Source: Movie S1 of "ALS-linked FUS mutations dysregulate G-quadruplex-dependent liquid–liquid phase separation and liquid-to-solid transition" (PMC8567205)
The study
The authors purify full-length, tag-free human FUS (wild-type and ALS-linked mutants) from E. coli, mix it in vitro with RNAs that fold into G-quadruplexes (G4), and test how G4-RNA and the mutations affect the protein's phase behaviour, using turbidity, microscopy and binding assays.

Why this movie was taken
It accompanies the wild-type FUS experiments with G4-RNA. A mixture of wild-type FUS (2 µM) and PSD-95 G4-RNA (2 µM) was dropped onto a glass slide and recording began immediately, at 25 °C. This set of experiments was done without the plasmid DNA that is added in other assays to block nonspecific protein interactions. There are no cells. The related figure images are phase-contrast; no fluorescent marker is mentioned, so colours in the frame do not report a label. Single panel, described as real time; no clock or scale bar is visible in the two frames seen, and the frame interval is not stated. The caption does not identify individual objects in the field.

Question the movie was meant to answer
Does material in a fresh mixture of FUS and G4-RNA change in form over time, and if so, how and how quickly?

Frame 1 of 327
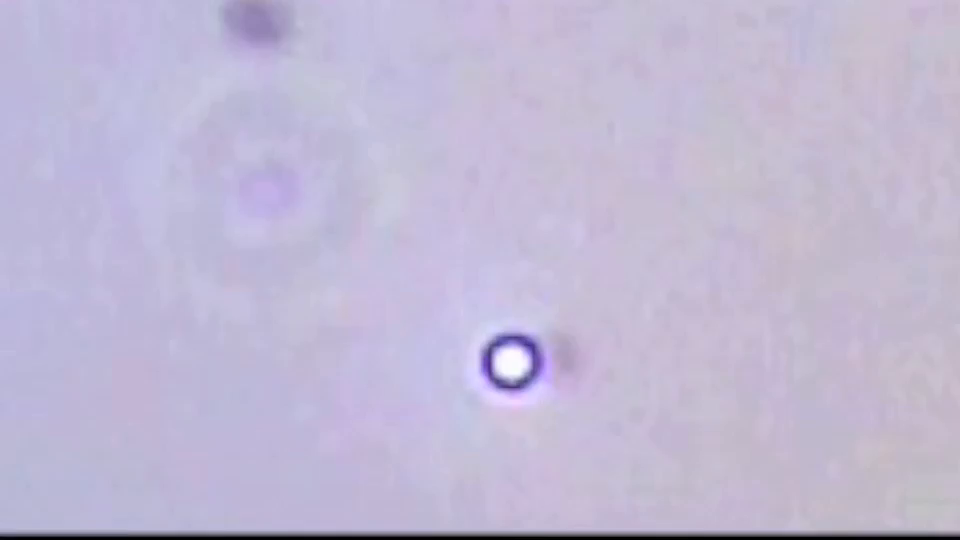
Wild-type FUS and a G-quadruplex RNA have just been mixed, and at least some of the material may already have condensed into liquid: one compact body has a smooth, circular outline, as surface tension would produce. In other work, FUS's prion-like N-terminal domain, rich in tyrosine, makes many weak contacts with other FUS molecules and with arginines in its RGG repeats. Those RGG regions also grip G4 structures, such as the one in PSD-95 mRNA, a neuronal message encoding a synaptic scaffold. An RNA that engages several FUS molecules could therefore concentrate them and lower the threshold for phase separation, probably explaining how 2 µM protein could condense. FUS condensates can also harden over time, a change linked to ALS.

The movie asks whether the fresh material keeps its form, and how fast any change comes. Liquid should fuse, spread or relax; a gel or solid should hold its shape or build irregular clumps.

For now the sharp body stands alone beside a faint smudge, with other blurred material out of focus. Contrast here reports refractive index, not composition, so a bubble or rigid sphere remains possible, and roundness alone does not prove fluidity.

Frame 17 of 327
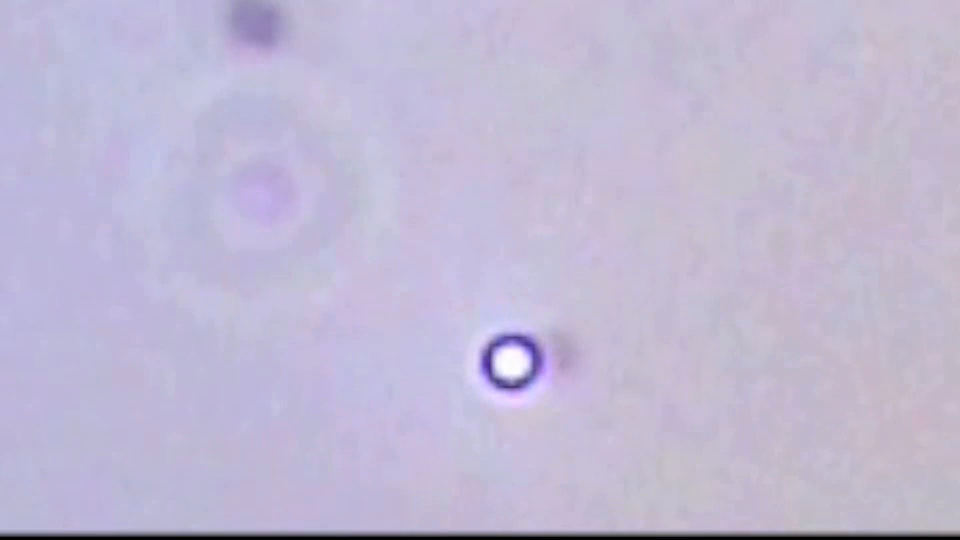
The FUS–G4-RNA material has not visibly changed form over these 16 frames, which, if the playback really is real time, is probably about a second or less. The round body keeps its diameter, smooth edge and position, so it shows no measurable growth, wetting or fusion. Any FUS and RNA still joining or leaving it must be roughly in balance, or too slow to see over so short a time. Its lack of visible jitter suggests that it rests on the glass or is too large for thermal motion to show.

The faint neighbour stays beside it without merging. It may lie at a different depth, so this is not evidence against fluidity. The other blurred bodies also hold their places, and no new condensates appear in the surrounding solution. This brief stability fits a relaxed droplet, but fits a gel, a rigid sphere or a bubble equally well.

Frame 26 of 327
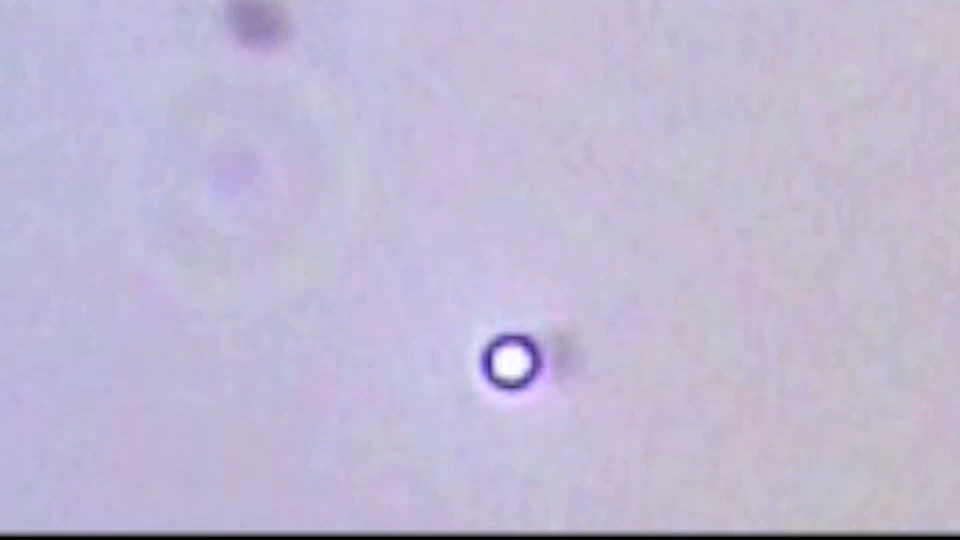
One blurred body in the FUS–G4-RNA mixture is loose in the solution. It has moved away from the sharp round body by roughly half that body's diameter, while the sharp body, its faint neighbour and the dark object at the field edge stay put. Movement of the stage or slide is therefore unlikely. A gentle current in the fresh drop, thermal motion or both probably carry it. Its rings also fade, perhaps because it is moving farther from the focal plane, although video compression can soften such weak contrast and make the motion look stepped.

This mobility matters because suspended condensates can meet by drifting or settling, and only contact would reveal whether they fuse like liquid or stick like solids. No contact occurs here, and the sharp body keeps its size and smooth outline. The movement thus shows transport through the buffer, not a change in the material's form, and does not establish what the drifting body is made of.

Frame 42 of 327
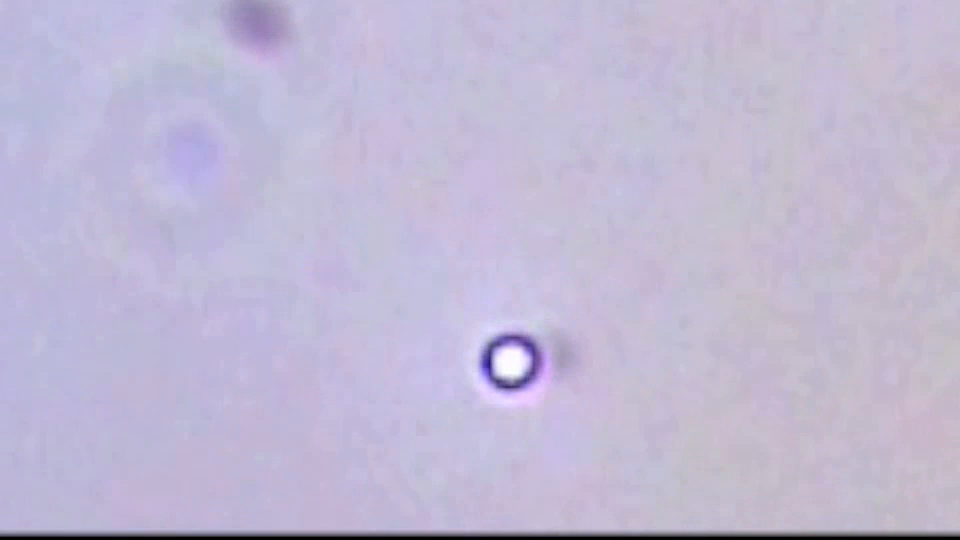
A weak, steady current in the fresh drop is probably carrying the loose body through the FUS–G4-RNA mixture. It has moved nearly another sharp-body diameter away from the round body, in much the same direction and at roughly the same average rate as before. Such persistence favours flow over thermal wandering, perhaps from spreading or evaporation of the drop. Video compression makes the displacement appear in steps, so these do not show the body sticking and breaking free.

Its rings have regained contrast without clearly widening, which weakens my earlier suggestion that it was moving farther from focus.

The sharp body and its faint neighbour do not follow, so they are probably held at the glass or sit in slower fluid near it. The sharp body's outline stays round and unchanged. No bodies touch, so whether the material is liquid or solid remains untested.

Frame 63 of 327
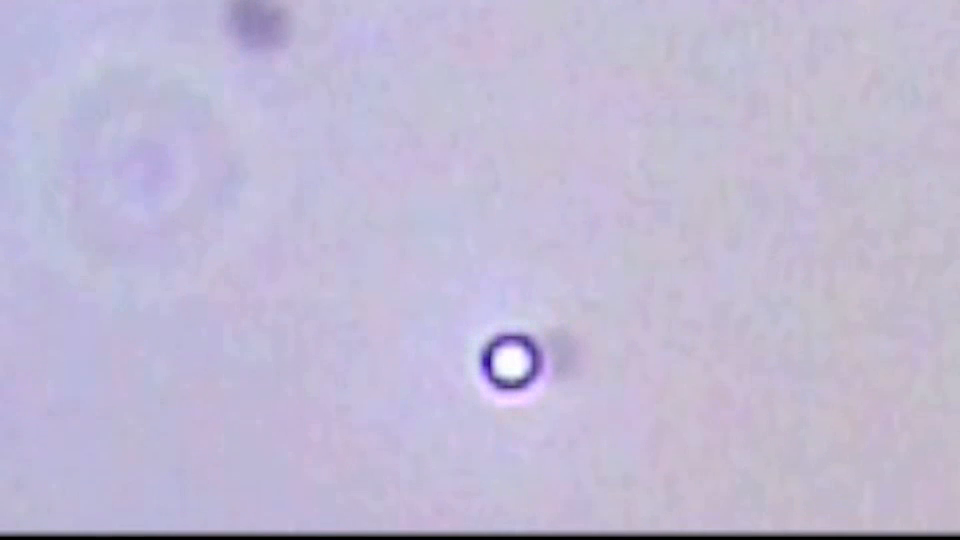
The current in the fresh drop probably continues to carry the loose body through the FUS–G4-RNA mixture. It moves most of another sharp-body diameter, still mainly away from the round body. Its average speed looks somewhat lower than before, which could mean that the flow is easing, but the stepped compression makes the rate uncertain. Its path also turns slightly, so a weak current with changing direction or some thermal motion fits better than the strictly steady flow I suggested. The central spot in its ring pattern is fainter, perhaps from a change in depth, but the contrast is too weak to show that the body itself has changed.

The sharp body keeps its diameter, smooth outline and position, and its faint neighbour stays apart. The anchored material therefore shows no growth, spreading or irregular clumping so far. With the loose body meeting nothing, FUS–RNA fluidity is still untested.

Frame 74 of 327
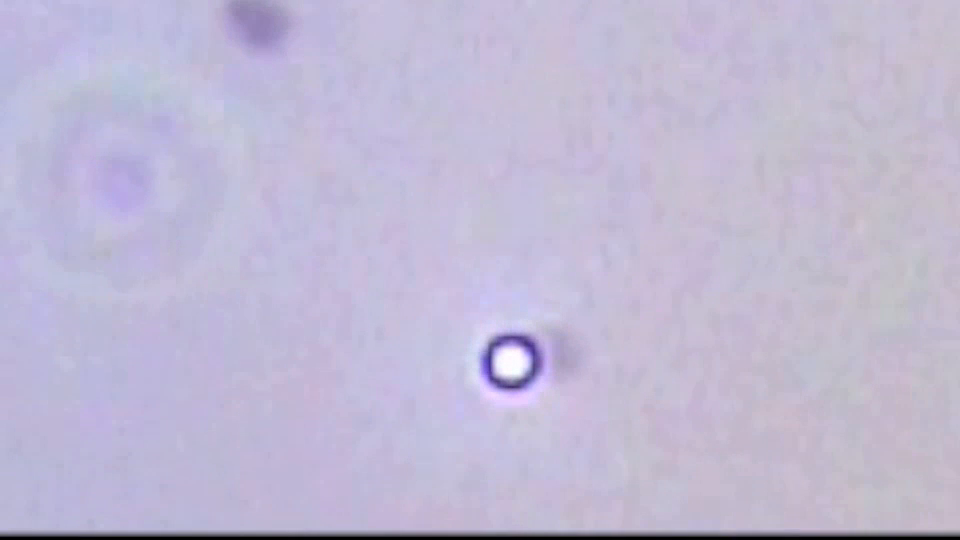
The loose body is still being carried through the fresh FUS–G4-RNA mixture, probably by the same weak current. It moves a little under half a sharp-body diameter in 11 frames, about the same average rate as over the previous interval, so the easing of flow I suggested is not supported. Its path bends slightly but keeps its main direction, as expected if a gentle current dominates and either changes direction or is joined by some thermal motion. The central spot of its ring pattern is clear again while the rings keep roughly the same width, so the earlier fading was temporary and probably came from compression or a small depth change, not from the body dissolving.

The sharp body and its faint neighbour remain in place and separate, with no visible growth, spreading or clumping. No lasting new condensate appears in the surrounding solution, and nothing has collided, so the mixture has still not shown whether its condensed material flows.

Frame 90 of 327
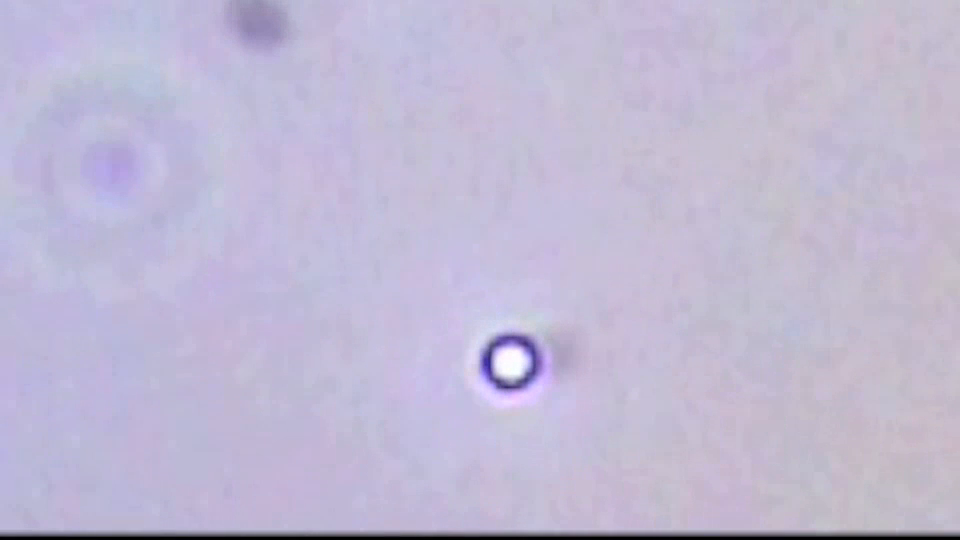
The current carrying the loose body through the FUS–G4-RNA mixture now appears to be weakening. The body moves only about a third of a sharp-body diameter in 16 frames, roughly half its previous average rate, still away from the round body. This revives the easing that I withdrew at frame 74, and would fit a freshly placed drop settling after it spreads, although the stepped compression still limits confidence. Its rings look slightly clearer and perhaps narrower, so it may be drifting a little closer to focus, but the change is too small to show sinking or a change in the body itself.

The sharp body and its faint neighbour keep their places, and the sharp outline stays round. If the movie is real time, only a few seconds have probably passed. Growth by capturing dilute protein and RNA, or hardening, could easily be too slow to see yet. With no contact between bodies, their fluidity remains untested.

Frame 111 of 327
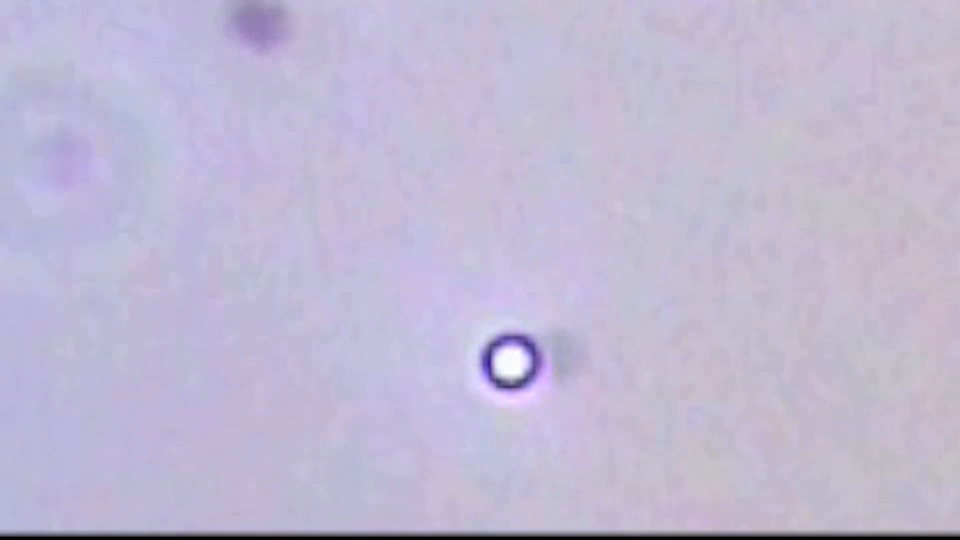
The current is still carrying the loose body through the FUS–G4-RNA mixture and shows no clear sign of fading. The body moves about four-fifths of a sharp-body diameter in 21 frames, close to its average rate before frame 90 and still away from the round body. More than half of that distance appears in a single frame, when the compressed picture refreshes. The slowing I reported at frame 90 was therefore probably a sampling effect, and I withdraw it. Its rings look weaker after the same refresh, so this cannot be read as sinking or dissolving.

The body is now partly leaving the field, making it a less likely partner for the fusion test. The sharp body keeps its diameter and smooth outline, and its faint neighbour remains apart. Stability under this gentle flow says little about fluidity: surface tension could hold a small droplet round in so weak a current, just as stiffness would a solid.

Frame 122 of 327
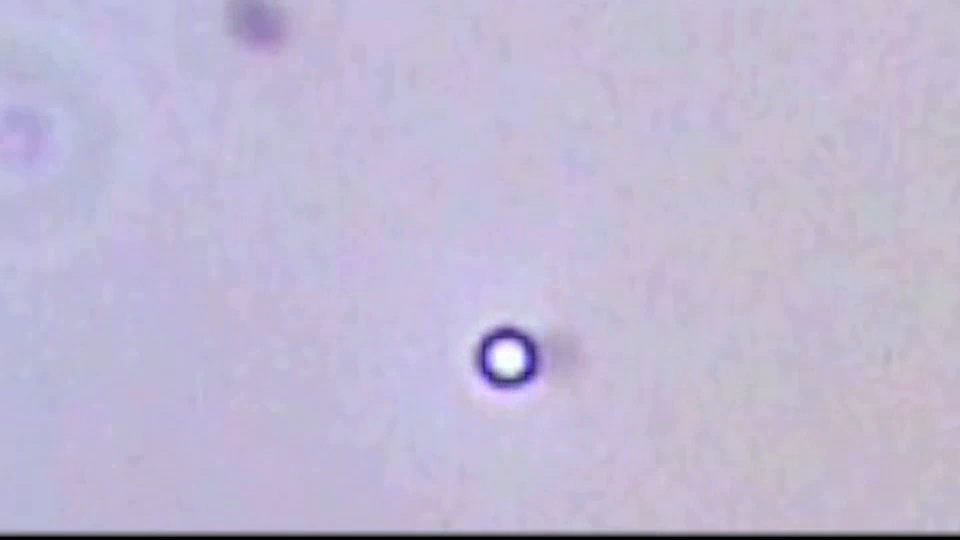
The sharp body in the FUS–G4-RNA mixture slips from its resting place, its first movement. At frame 114 it shifts by about a twelfth of its diameter, broadly in the loose body's direction, while its faint neighbour and the dark object at the field edge show no matching shift. A slide movement is therefore unlikely. Something local has changed: its grip on the glass may have loosened under the drag of the current, or become uneven around its base. The slip itself leaves its size and bright centre unchanged.

At frame 122 its rim thickens on all sides, enlarging its outlined area by about a sixth, and the clear gap to the neighbour begins to fill. This rests on one picture refresh and must persist before it counts as growth, spreading or contact.

The loose body meanwhile moves about four-fifths of a sharp-body diameter in 11 frames, nearly double its previous average. Most of that falls in two refreshes, so the current need not have sped up.

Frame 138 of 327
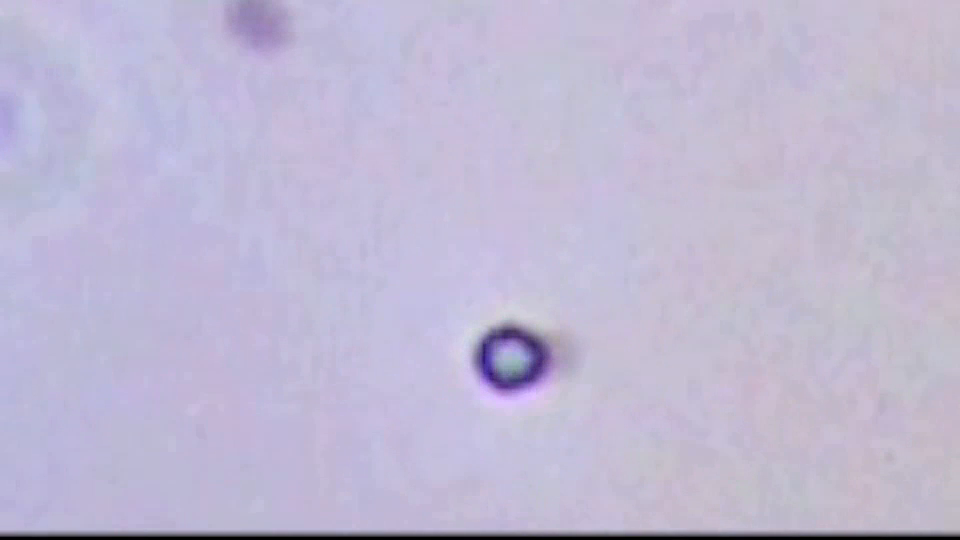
The sharp body in the FUS–G4-RNA mixture is changing form, the first clear sign in the movie. The thicker rim seen at frame 122 persists and develops: by frame 138 the outline is about a fifth longer toward the faint neighbour and about an eighth wider across that axis, while its opposite edge barely moves. The bulge is present by frame 130. The bright centre dims in two steps, at frames 130 and 138, to about the brightness of the surrounding solution.

A pure focus change should broaden the rim fairly evenly, and the dark object at the field edge keeps its contrast and sharpness, so the one-sided bulge suggests deformation, uneven spreading on the glass or early contact with the neighbour. A flatter or internally uneven body would focus light less strongly and could dim this way, but a change in this body's own depth or tilt could too. The neighbour remains visible, so fusion is not shown; liquid should round up again, while a stiffening body should keep its irregular shape.

The current meanwhile carries the loose body's centre to the field edge.

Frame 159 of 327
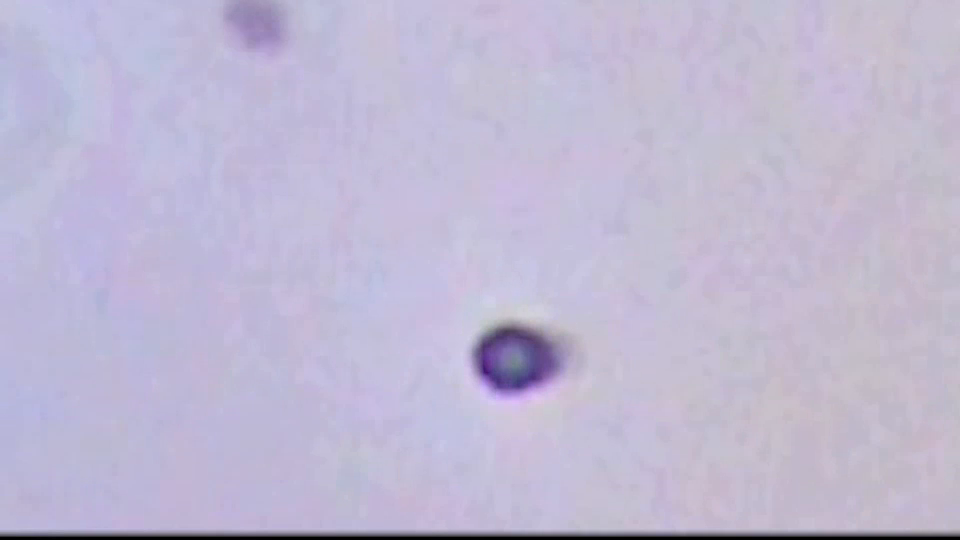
The sharp body in the FUS–G4-RNA mixture keeps deforming toward its faint neighbour and now looks like a blunt teardrop, about 1.3 times as long as wide. Its long axis grows by about another eighth while its width across that axis barely changes, so the body must be gaining material, thinning in depth or tilting into view. Its bright centre shrinks and becomes darker than the surrounding solution, so it no longer acts as a simple focusing sphere. Both changes advance at frame 146 and again at frame 153, then nearly hold.

The dark object at the field edge does not change in sharpness, which argues against refocusing of the whole field, though it is too blurred to exclude a small shift. The neighbour persists as a thin fringe at the tip, so its material may be joining the body, but an attached pair rotating would look similar.

No rounding up follows so far, as a stiffening FUS–RNA network might show. My earlier test was too simple, though: a liquid pinned to glass can also stay irregular. The darkening could reflect denser packing or an uneven interior, but does not prove hardening. The loose body's centre has now left the field.

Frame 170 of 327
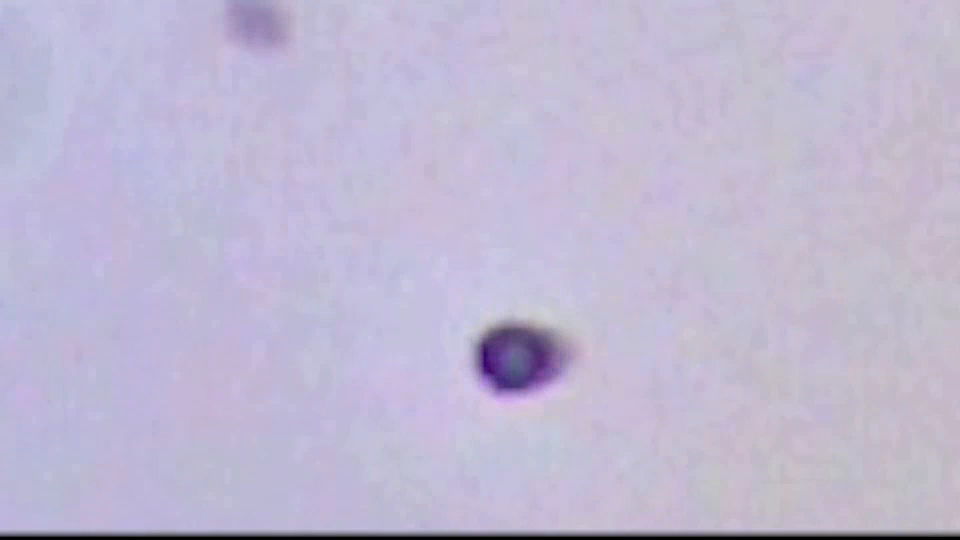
The deformed body in the FUS–G4-RNA mixture holds its teardrop shape, with no sign of rounding up. Its length and width stay nearly constant through frame 169, although its centre darkens further at frame 162. In frame 170 the blunt end tapers more smoothly into the faint fringe and the centre dims again. This could mean the neighbour's material is becoming continuous with the body, but the change arrives with a picture refresh and needs to persist before it counts as joining.

The pause would fit a viscous or stiffening FUS–RNA network, in which surface tension cannot quickly erase the bulge. But the shape has held for probably about half a second, and in other work even fresh droplets of a FUS mutant take up to several seconds to relax after contact (PMC8510580), so a liquid could simply not have had time. Pinning to the glass or a tilted pair would look the same, so hardening is not shown.

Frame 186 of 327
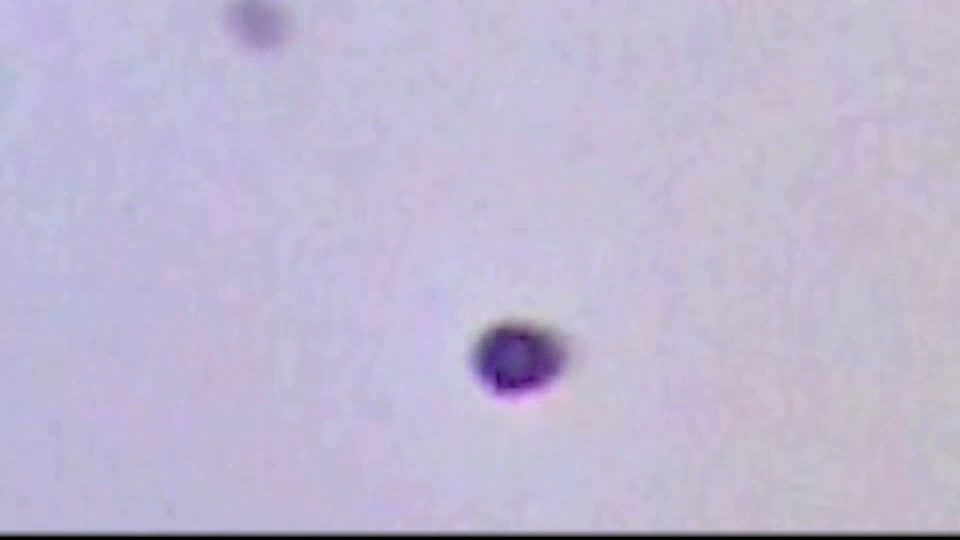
The deformed body in the FUS–G4-RNA mixture is turning from a teardrop into a fuller oval, probably as the neighbour's material joins it or moves into line with it. By frame 178 the blunt end has filled out and the bright centre has dimmed; both changes then hold through frame 186. The faint fringe at the tip shrinks, so the smooth taper at frame 170 was a step in a lasting change.

Filling in around a junction is what surface tension would do to a slow, viscous liquid, which weakens my suggestion of a stiffening network. But the edge opposite the bulge also softens, while the dark object at the field edge stays about as blurred as before. The body may therefore be tilting or shifting in depth, and a rotating solid pair could look similar. The dark angular arc inside it at frame 186 arrives with a picture refresh, so it is not evidence of internal structure. A return to a circular outline would favour fusion.

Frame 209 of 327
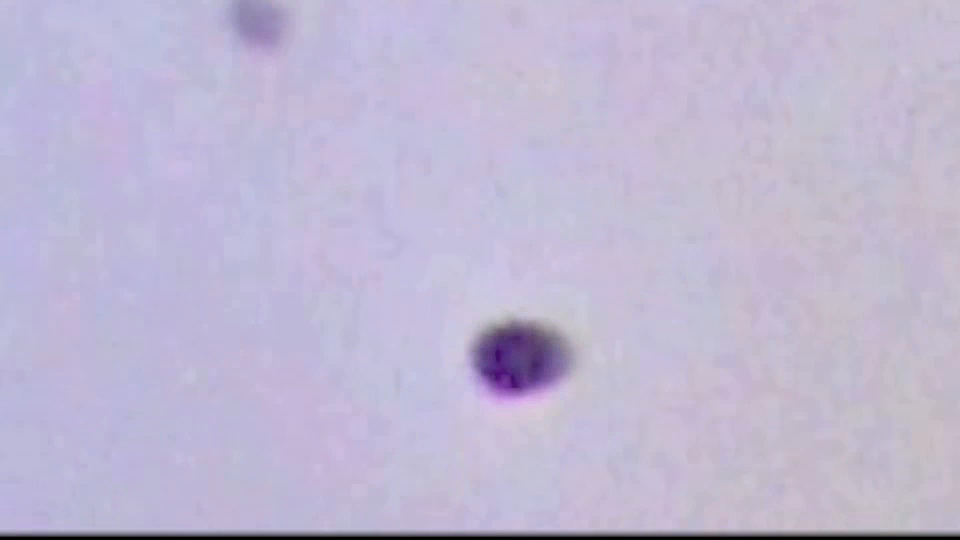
The FUS–G4-RNA body takes up the last of the fringe at its tip into one continuous, egg-shaped outline, but it is not rounding up. By frame 201 it is only a few percent larger in both length and width, so its proportions stay at about 1.3 to 1, and they hold through frame 209. The neighbour can no longer be told apart, as expected if the two have coalesced, if the body has spread to where the neighbour lies, or if one now lies over the other.

The steady proportions show no return to the circle I expected of a relaxing liquid, so the filling-in at frame 186 was weaker support for surface-tension flow than I suggested. A viscous droplet pinned to the glass, a stiffening network or a tilting solid pair all remain possible.

The bright centre has gone, so the body no longer focuses light like a smooth sphere, perhaps because it is flatter, uneven inside or at another depth. The dark flecks at frame 209 arrive with a picture refresh and must persist before they count as internal structure.

